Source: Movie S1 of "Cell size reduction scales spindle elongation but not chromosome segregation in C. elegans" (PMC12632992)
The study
The authors film early C. elegans embryos by lattice light-sheet microscopy, track centrosomes, chromosomes and cell outlines in each cell, and ask how spindle and chromosome movements relate to cell size. They also use embryos made larger or smaller by RNAi, laser cutting, electron tomography and modelling.

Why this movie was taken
It is the untreated wild-type example of the live imaging, starting at the 2-cell stage. Green is GFP::γ-tubulin (centrosomes). Magenta is both mCherry::histone H2B (chromosomes) and mKate2::PH (cell membrane), which share one channel. Upper panel: a two-dimensional view, included so that the weak chromosome signal can be seen. Lower panel: maximum Z-projection of the same embryo. The embryo is not compressed and is kept at 20 °C. Images were acquired every 10.3 s; the printed clock runs from 00:00:00 to 02:51:29, so the file appears to skip time points. Scale bar 10 µm.

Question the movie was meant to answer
What do the cells, centrosomes and chromosomes of an unperturbed embryo do over this period of development?

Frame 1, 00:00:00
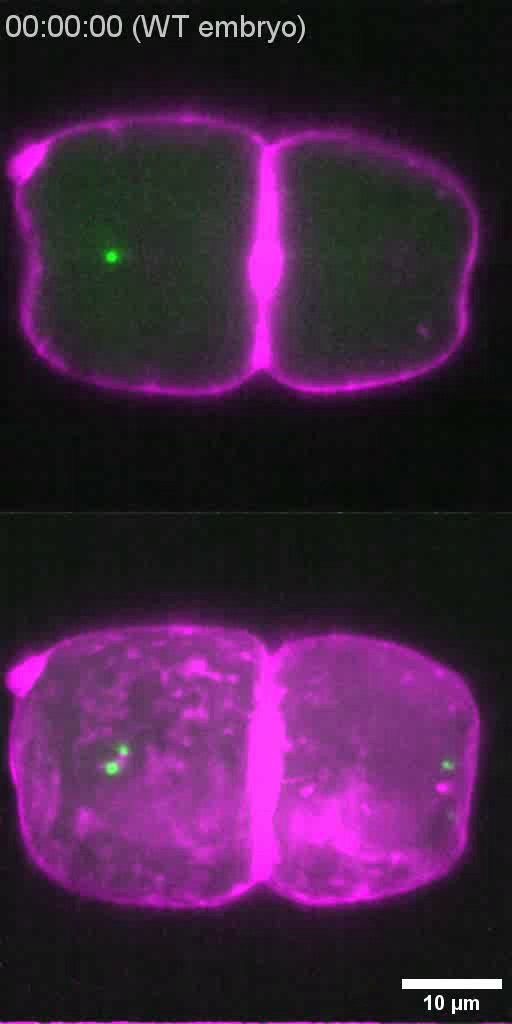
This C. elegans embryo has just completed its first, unequal division and is in early interphase of the second cell cycle. The larger cell, AB, lies beside a bright body that is probably a polar body, marking the anterior; the smaller cell is the germline precursor P1. mKate2::PH binds phosphoinositides in the plasma membrane and outlines both cells. It is strongest at their contact, where two membranes are pressed together; the central swelling there may be the midbody region or folded membrane left by cytokinesis.

GFP::γ-tubulin marks centrosomes, whose pericentriolar material nucleates microtubules. AB already has two small foci about 2 µm apart, so its inherited centrosome has given rise to a pair that is starting to separate. P1 shows a weaker focus near its posterior cortex, with perhaps a fainter partner. Both sets lie away from the new contact, as expected if they still sit where the poles of the first spindle ended up. The small foci suggest little pericentriolar material, before mitotic maturation. Histone H2B shows no condensed chromosomes, though its signal is weak.

In other work, centrosomes move to opposite sides of the nucleus, enlarge and build a spindle, with AB dividing before P1. The experiment asks how these spindle and chromosome movements change as successive divisions make cells smaller.

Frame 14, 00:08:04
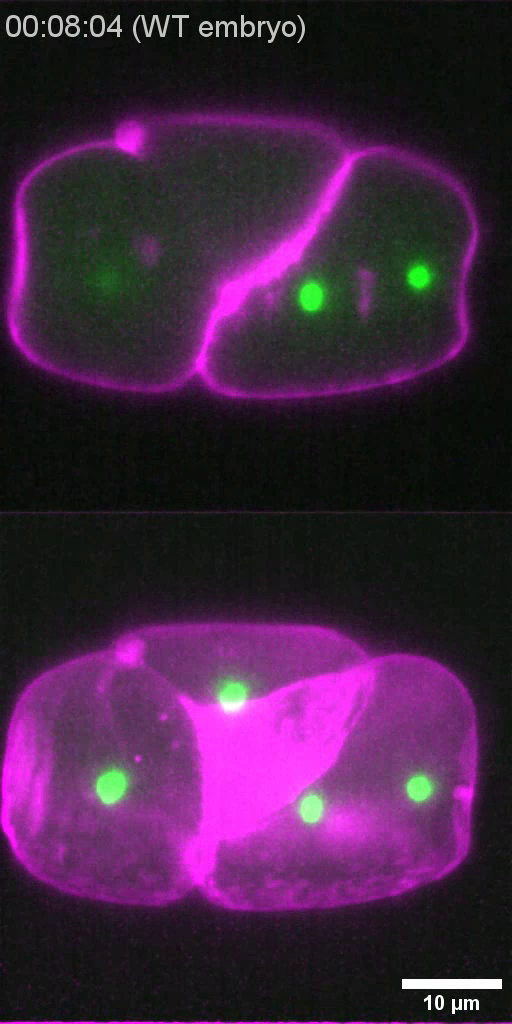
AB is now in anaphase and beginning to divide, while P1 is still in metaphase: the expected lag of the germline precursor. γ-tubulin foci have grown in both cells as the centrosomes matured, first and larger in AB. AB's poles spread slowly to about 9 µm apart, then reached about 15 µm within the last 80 s, consistent with anaphase elongation.

AB rounded up and bulged into P1 before elongating obliquely over it, tilting their contact; the eggshell probably prevents it from elongating straight across. In the same 80 s the polar body moved from the anterior end to a notch in AB's surface, probably carried by cortical flow toward a starting furrow.

P1's centrosome pair, now confirmed, separated across the embryo's axis, then rotated onto it between about 2 and 5 minutes. Other work attributes this to dynein pulling on microtubules from the anterior contact. H2B now forms a plate midway between P1's poles, across the spindle.

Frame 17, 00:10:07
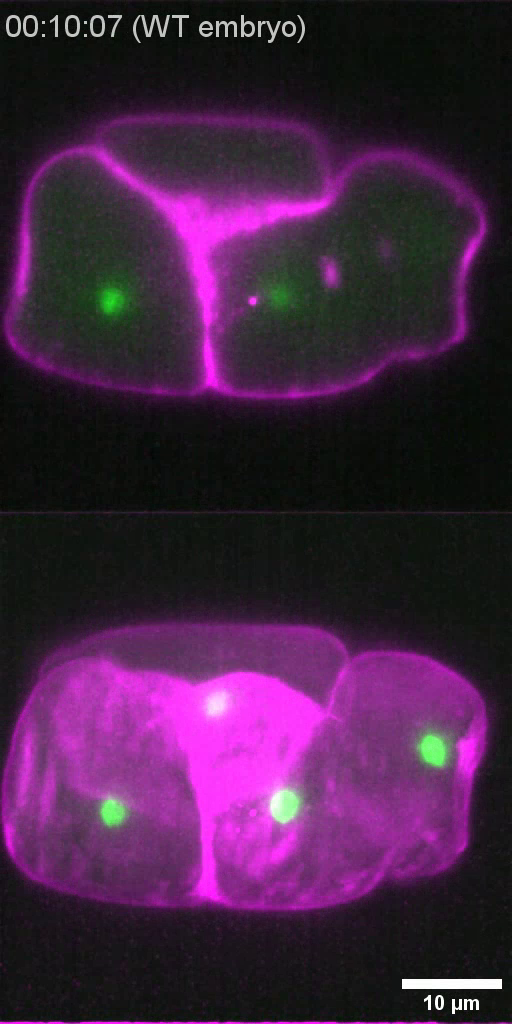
AB completes its furrow, giving ABa and ABp, while P1 enters anaphase about two minutes behind it. AB's cleavage is one-sided in this plane: the membrane cuts in from the notch holding the polar body toward the P1 contact, and the remaining opening between the daughters shrinks and is gone by 10:07. An actomyosin ring probably drives it. The polar body goes in with the furrow, supporting cortical flow. ABp now sits over P1, marking the future dorsal side, and the three cells' contacts meet in a Y.

P1 still holds a single H2B plate at 8:45, but two masses by 9:26, about 5 µm apart and then 6 µm. Its poles spread from about 11 to 16 µm, fastest at first, so spindle elongation contributes to chromosome separation. The spindle also tilts as P1 deforms beneath ABp. A new indentation in P1's surface aligns with the spindle midzone, probably its starting furrow.

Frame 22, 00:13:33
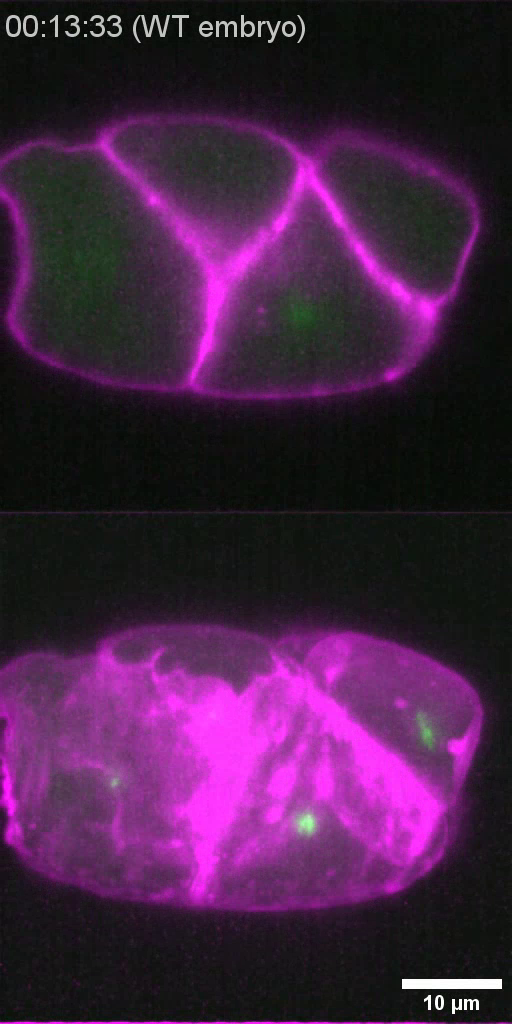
P1 completes its division, producing the larger EMS and the smaller germline precursor P2, so the embryo now has four cells. The ventral indentation was indeed its furrow: it is deep at 10:48, and membrane separates the daughters in this plane by 11:30. EMS's compact H2B mass dims into a diffuse haze by about 12:11, consistent with chromosomes decondensing as the nucleus re-forms.

The centrosomes lose γ-tubulin in the order the cells divided. ABa's shrinks to a speck and ABp's fades from view, while EMS's peaks near 11:30 and then declines. P2's stretches into a thin, oblique streak about 3–4 µm long. Falling mitotic kinase activity probably lets the pericentriolar material disassemble; in other work, microtubules pulled from the cortex stretch and tear it.

Meanwhile ABp wedges down between its neighbours. The ABa–ABp–EMS junction moves about 5 µm ventrally, EMS becomes roughly triangular, and the cells settle into the rhomboid arrangement. ABa's anterior surface dents, possibly through cortical contraction.

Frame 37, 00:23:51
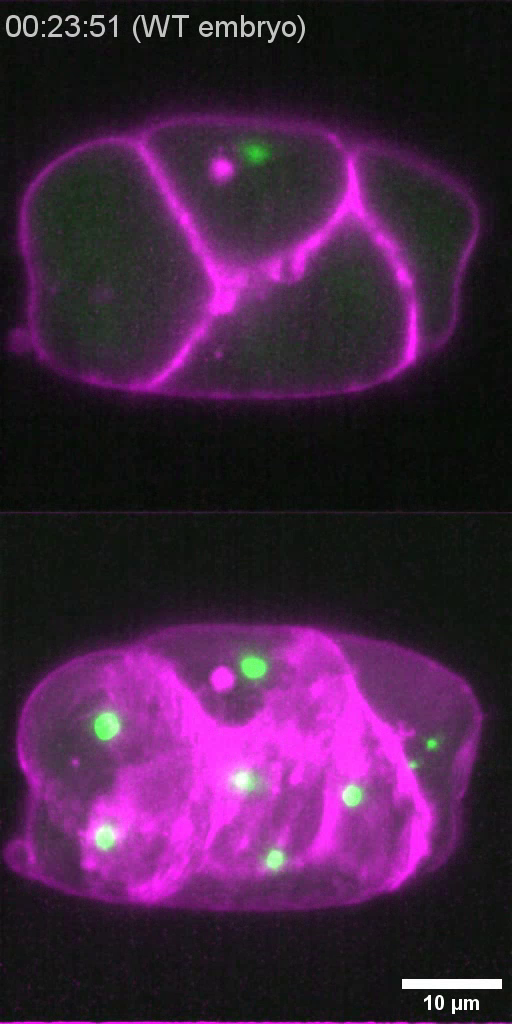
The four cells start their next divisions in lineage order: ABa is in anaphase by 23:10 and ABp probably by 23:51, EMS is slightly behind, and P2 is only separating its centrosomes. ABa's remnant resolves into a close γ-tubulin pair by 14:56, and ABp's pair follows by 15:37, already about 4 µm apart. EMS's is clear by 19:03 and P2's by the end, when its foci are about 3 µm apart. The foci enlarge as mitotic kinases probably rebuild the pericentriolar material.

ABa's H2B condenses from a diffuse nucleus at 19:44 into a plate across the spindle by 21:48, and at 23:10 the plate has split into two masses about 4 µm apart. The poles of ABa and ABp stay within about 6–9 µm in projection, then reach about 11 µm in the last 80 s, so the spindle lengthens as the chromatids part. EMS's pair spreads to 10 µm while turning toward the long axis; in other work, Wnt and Src signals from P2 orient it.

ABa and ABp round up, erasing ABa's dent. ABp gains a broad contact with P2, where Notch signalling specifies ABp in other work. The compact H2B-bright ball in ABp is probably the engulfed polar body: it is too bright and off-centre for a metaphase plate, and AB cells normally engulf the second polar body [PMC11581207].

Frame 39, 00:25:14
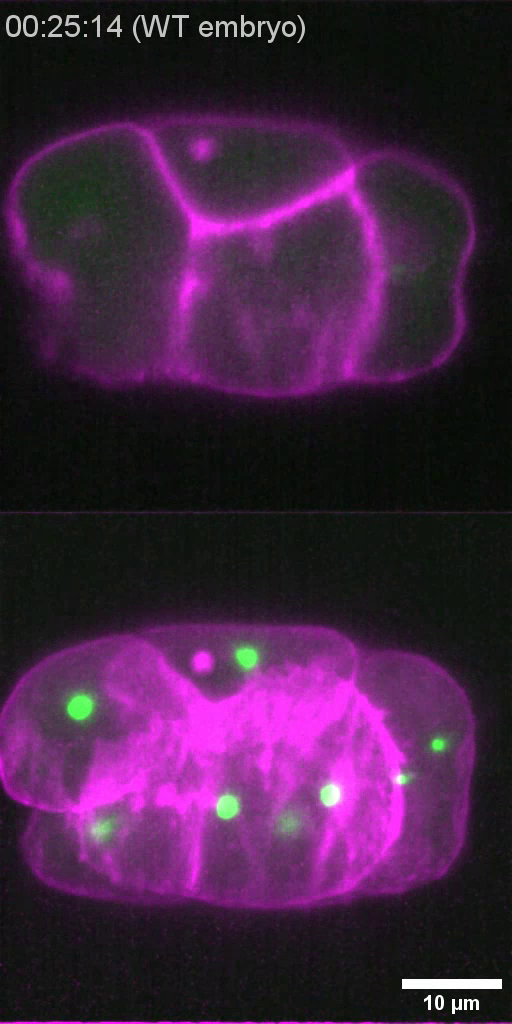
ABa and ABp pass through anaphase, and ABa begins to cleave, confirming the earlier staging. A faint H2B mass now lies about 3–4 µm from ABa's dorsal pole, as expected for one separated chromatid set. A cleft opens from ABa's anterior surface as its dorsal half bulges forward; an actomyosin ring probably drives it. ABp's poles reach about 17 µm apart in projection, with one appearing to lie beside EMS at another depth. One pole in each AB cell turns diffuse, through γ-tubulin dispersal or blur from depth. ABp's H2B-bright ball neither splits nor follows the poles, supporting the polar-body reading.

EMS is probably in metaphase: its poles stay about 10 µm apart while their axis swings from about 40° to nearly parallel with the embryo's long axis, mostly in the last 40 s, though ABp's pole crosses nearby. EMS narrows ventrally, consistent with mitotic rounding, and its folded contact with ABp smooths. P2's centrosomes separate to 5 µm, one beside EMS, so P2 still lags.

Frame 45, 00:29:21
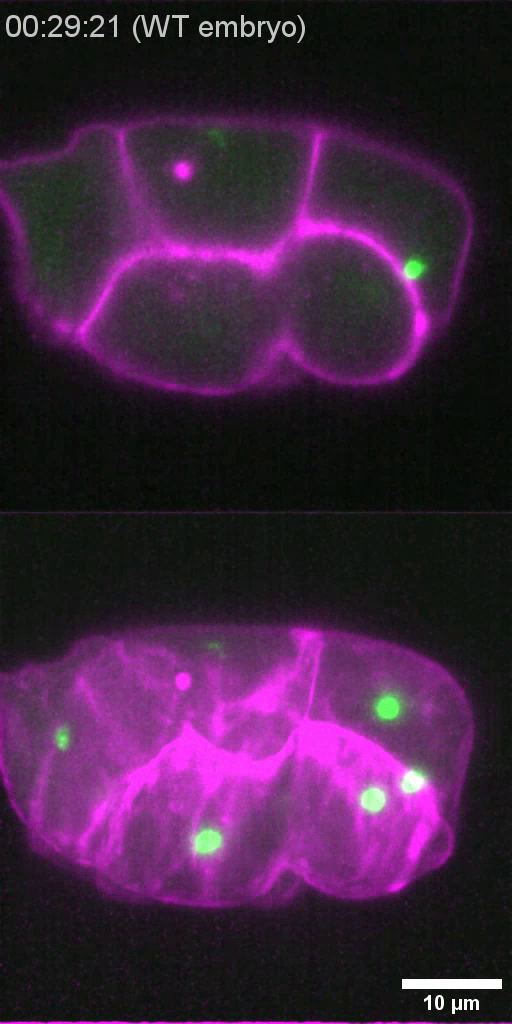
EMS passes from metaphase through anaphase and is now cleaving along the embryo's long axis. Its poles first draw in to about 8 µm in projection, then spread from 10–11 µm at 27:17 to about 17 µm, confirming the earlier staging. A ventral furrow appears by 28:40; by 29:21 it is deep and opposed by a dorsal dip, probably through an actomyosin ring. The future daughters are anterior MS and posterior E, the gut precursor. The puncta in EMS could be vesicles, so I infer anaphase from its poles, not H2B.

ABa's cleft deepens into a membrane partition by about 27:17, then its daughters shift and the ventral one leaves this plane. Its visible γ-tubulin focus shrinks to a speck, while ABp's dorsal one becomes a faint streak, repeating the post-mitotic disassembly. ABp's own furrow is not visible here.

P2 still lags: its foci enlarge and reach nearly 8 µm apart. The round H2B-containing nucleus visible at 27:58 then fades, through nuclear envelope breakdown or movement out of plane.

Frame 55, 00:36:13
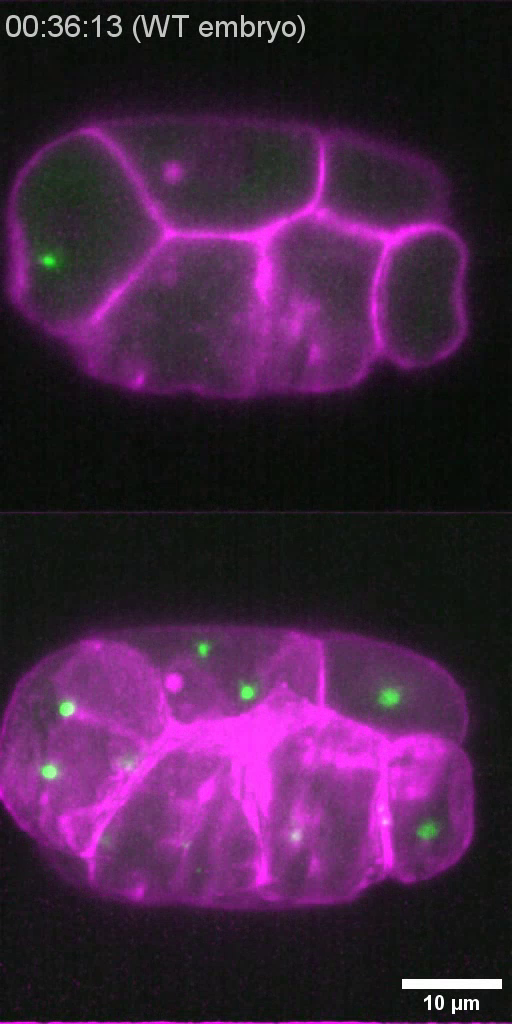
P2 now passes through anaphase and divides, the last of the four cells to do so, completing the expected eight-cell stage, although not every AB daughter can be resolved here. Its poles stay about 8 µm apart until 31:24, then reach about 12 µm by 32:47 and 14–15 µm by 34:50, so the earlier loss of its nucleus was probably envelope breakdown. By 34:09 membrane separates dorsal C from the smaller germline precursor P3. P3 lies against E; other work links this placement to a reversal of P2's polarity.

EMS finished first: a membrane divides MS from E in this plane by 30:43. That boundary then shifts anteriorly, probably as P3 pushes in behind E.

MS's and E's γ-tubulin foci shrink as they exit mitosis, and C's and P3's become diffuse by 36:13. Meanwhile one visible ABa daughter and one ABp daughter are preparing their next mitosis: their close centrosome pairs separate to 6–7 µm, mostly by 34:50, and then enlarge.

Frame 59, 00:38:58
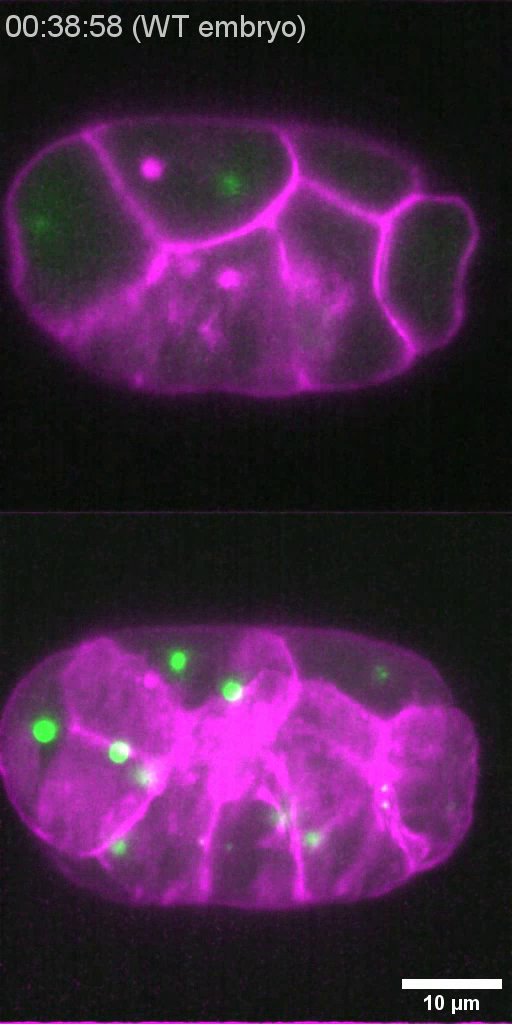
The AB daughters advance toward their next division while P2's daughters, C and P3, complete mitotic exit. In the visible ABa daughter, γ-tubulin foci enlarge strongly as the centrosome pair swings from nearly across the embryo to nearly along its long axis, mostly by 37:35. Dynein pulling on astral microtubules could drive this turn. The poles then reach about 8 µm apart, suggesting prometaphase or metaphase, though no plate is visible. The visible ABp daughter's poles also enlarge but stay about 6 µm apart; its posterior border bows outward, consistent with mitotic rounding.

Other foci brighten behind the anterior cells and over E in projection. They may belong to the remaining, deeper AB daughters, which would fit the synchrony expected of these sisters.

C's focus shrinks to a speck and P3's posterior one nearly vanishes as pericentriolar material disassembles. E and P3 broaden their contact, closing the ventral notch, probably through adhesion and post-mitotic relaxation. A bright ball appears in MS, either chromatin or internalized membrane.

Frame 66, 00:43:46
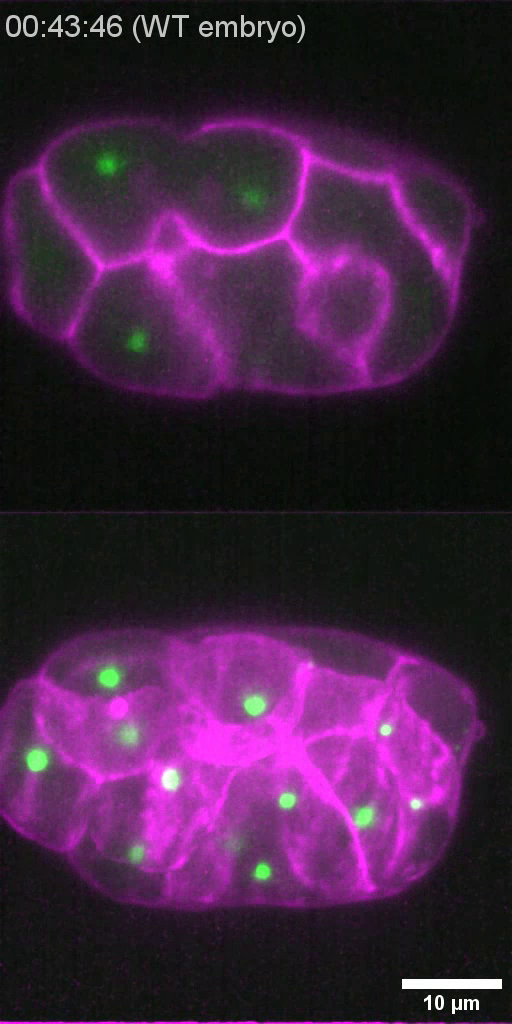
All four AB daughters pass through mitosis nearly together. In the dorsal ABp daughter, the poles stay about 6 µm apart until 40:20, then reach 9 µm by 41:42, 12 µm by 42:24 and 15 µm by 43:46. A faint H2B mass off-centre by 42:24 supports anaphase. Opposing dorsal and ventral indentations at 43:46 show its furrow starting; a contractile actomyosin ring probably drives it.

The foci over E do belong to another AB daughter, probably ABp's second: they spread from about 7 to 13 µm on the same schedule. Its rounded end bulges into this plane beside E from 41:42. The visible ABa daughter's poles also separate, and its sister probably enters the plane ventrally, though their inner poles overlap in projection.

The EMS daughters follow. MS's centrosomes enlarge and separate from about 4 to 7.5 µm, while smaller foci, probably E's, reach about 8 µm. P3 narrows to a sliver in this plane, displaced by its elongating neighbours or by rotation of the embryo.

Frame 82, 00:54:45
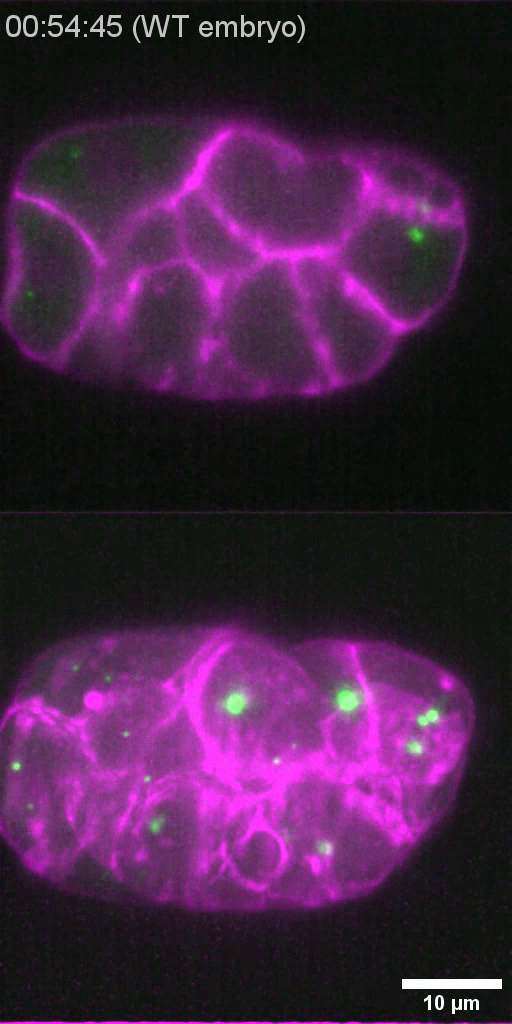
MS, then E, and finally C pass through mitosis, while AB's eight descendants return to interphase and germline P3 lags. AB's cleavage partitions appear by about 45:50; their γ-tubulin foci fade to specks over the next few minutes.

Both EMS daughters turn their spindles before elongating: from about 70° to the embryo's long axis, MS's swings to under 10° and E's to about 30° by 49:16. Cortical dynein pulling on astral microtubules could do this, perhaps guided by cell shape. MS leads: an H2B plate lies midway between its poles at 47:53, when they are about 7 µm apart; they reach 10 µm by 49:16, and a furrow notches the cell by 50:38. E's poles stay near 7 µm until 49:16, then reach 10 µm at 49:57 and about 12 µm by 50:38, about 90 s behind MS. E furrows ventrally as its posterior half bulges into the pole; membrane separates Ea from Ep in this plane by 52:42, and MS is also divided.

C's centrosomes enlarge, hold 6–8 µm apart, then reach 11 µm at 54:45 as its dorsal surface dents: anaphase and a probable early furrow. P3, squeezed dorsally by Ep, has only a small, close pair.

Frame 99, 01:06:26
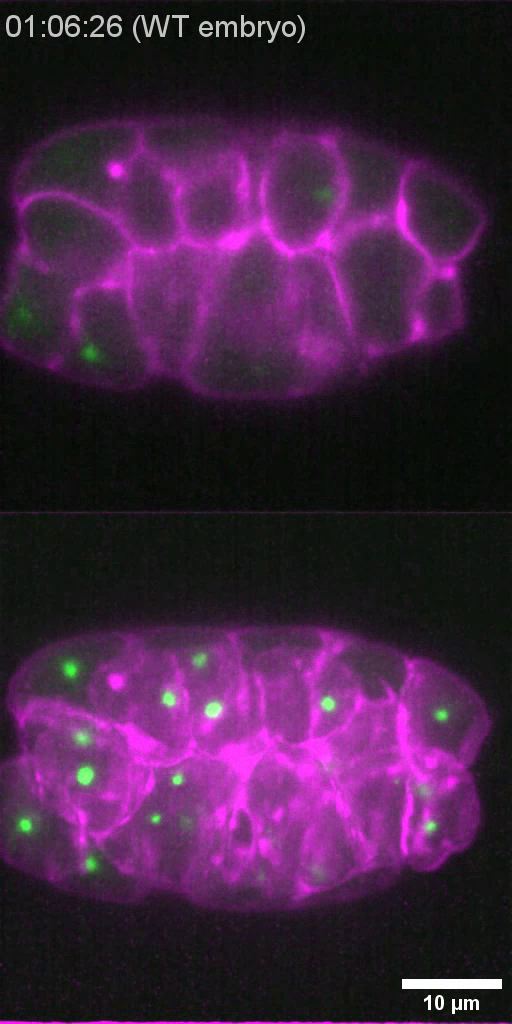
AB's eight descendants pass through their next mitosis nearly together, while the lagging germline precursor P3 divides unequally. The AB cells' γ-tubulin foci enlarge strongly between 56:49 and 1:00:56, consistent with centrosome maturation. Two anterior AB cells then hold their poles about 7–8 µm apart, with a single H2B plate across each spindle at 1:01:37 and 1:02:18. By 1:03:00 both plates have split, into masses about 3 µm apart in the ventral cell and nearly 6 µm in the dorsal one: both entered anaphase within the same 40 s, the dorsal one slightly ahead. The ventral spindle lengthens at the same time, from 7 to 9 µm and then to about 11 µm by 1:04:22, with its chromosomes lying toward the poles. A dorsal cell, probably also AB-derived, elongates and is partitioned by 1:06:26, as foci begin to shrink.

P3 rounds up into its neighbour, and its poles spread from about 7 µm at 1:02:18 to about 9 µm. It yields a larger dorsal cell, probably D, and a smaller ventral one, probably germline P4.

C had finished cleaving by about 56:49. The wedge-shaped E daughters show no spindles, while a new close centrosome pair ventrally may mark an MS daughter preparing to divide.

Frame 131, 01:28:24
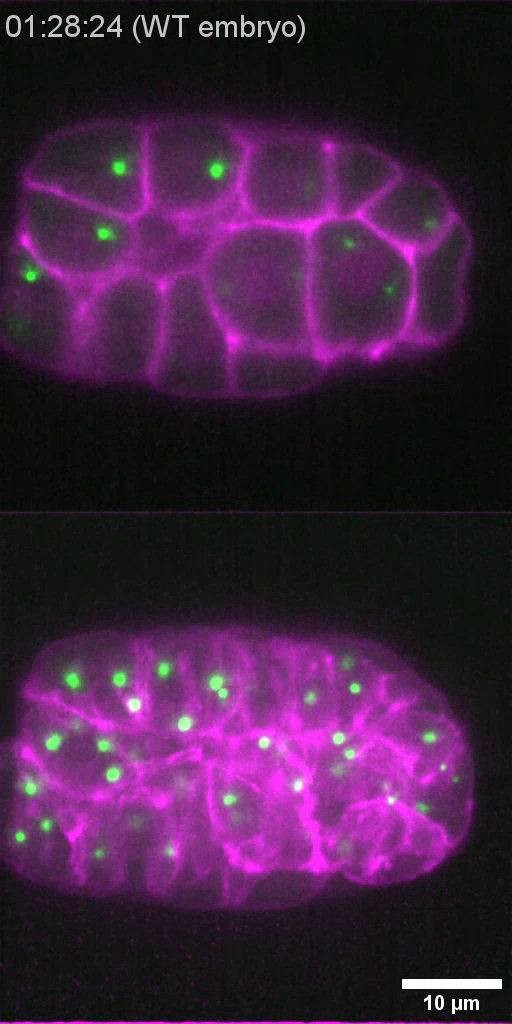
The embryo is probably starting gastrulation: the gut precursors Ea and Ep sink inward while the surrounding lineages keep dividing. Their large profiles come to lie more centrally between 1:20:51 and 1:28:24, and a flattened cell, possibly an MS descendant, now lies beneath Ea, though embryo rotation may contribute. In other work, apical actomyosin contraction and movement of neighbouring cells internalize the E cells during a lengthened cycle. That delay fits here: Ea and Ep keep diffuse H2B-containing nuclei and weak γ-tubulin foci, and only by the end does Ep show a pair about 6 µm apart.

The ventral centrosome pair noted earlier now fits an MS daughter. Four foci, probably from both MS daughters, are large by 1:10:33. Both pairs spread together from about 7 to 11 µm between 1:13:18 and 1:15:21, as a cleft cuts into the daughter in this plane: anaphase and cytokinesis, after which most of the foci shrink. Four dorsal-posterior foci, probably C's daughters, brighten from about 1:16; their pairs stay near 6 µm until 1:22, then one reaches 10 µm by 1:24:58, so C's daughters divide next. AB's descendants stay in interphase until small centrosome pairs resolve at 1:24:58, then enlarge in near synchrony by 1:28:24, suggesting another mitotic entry.

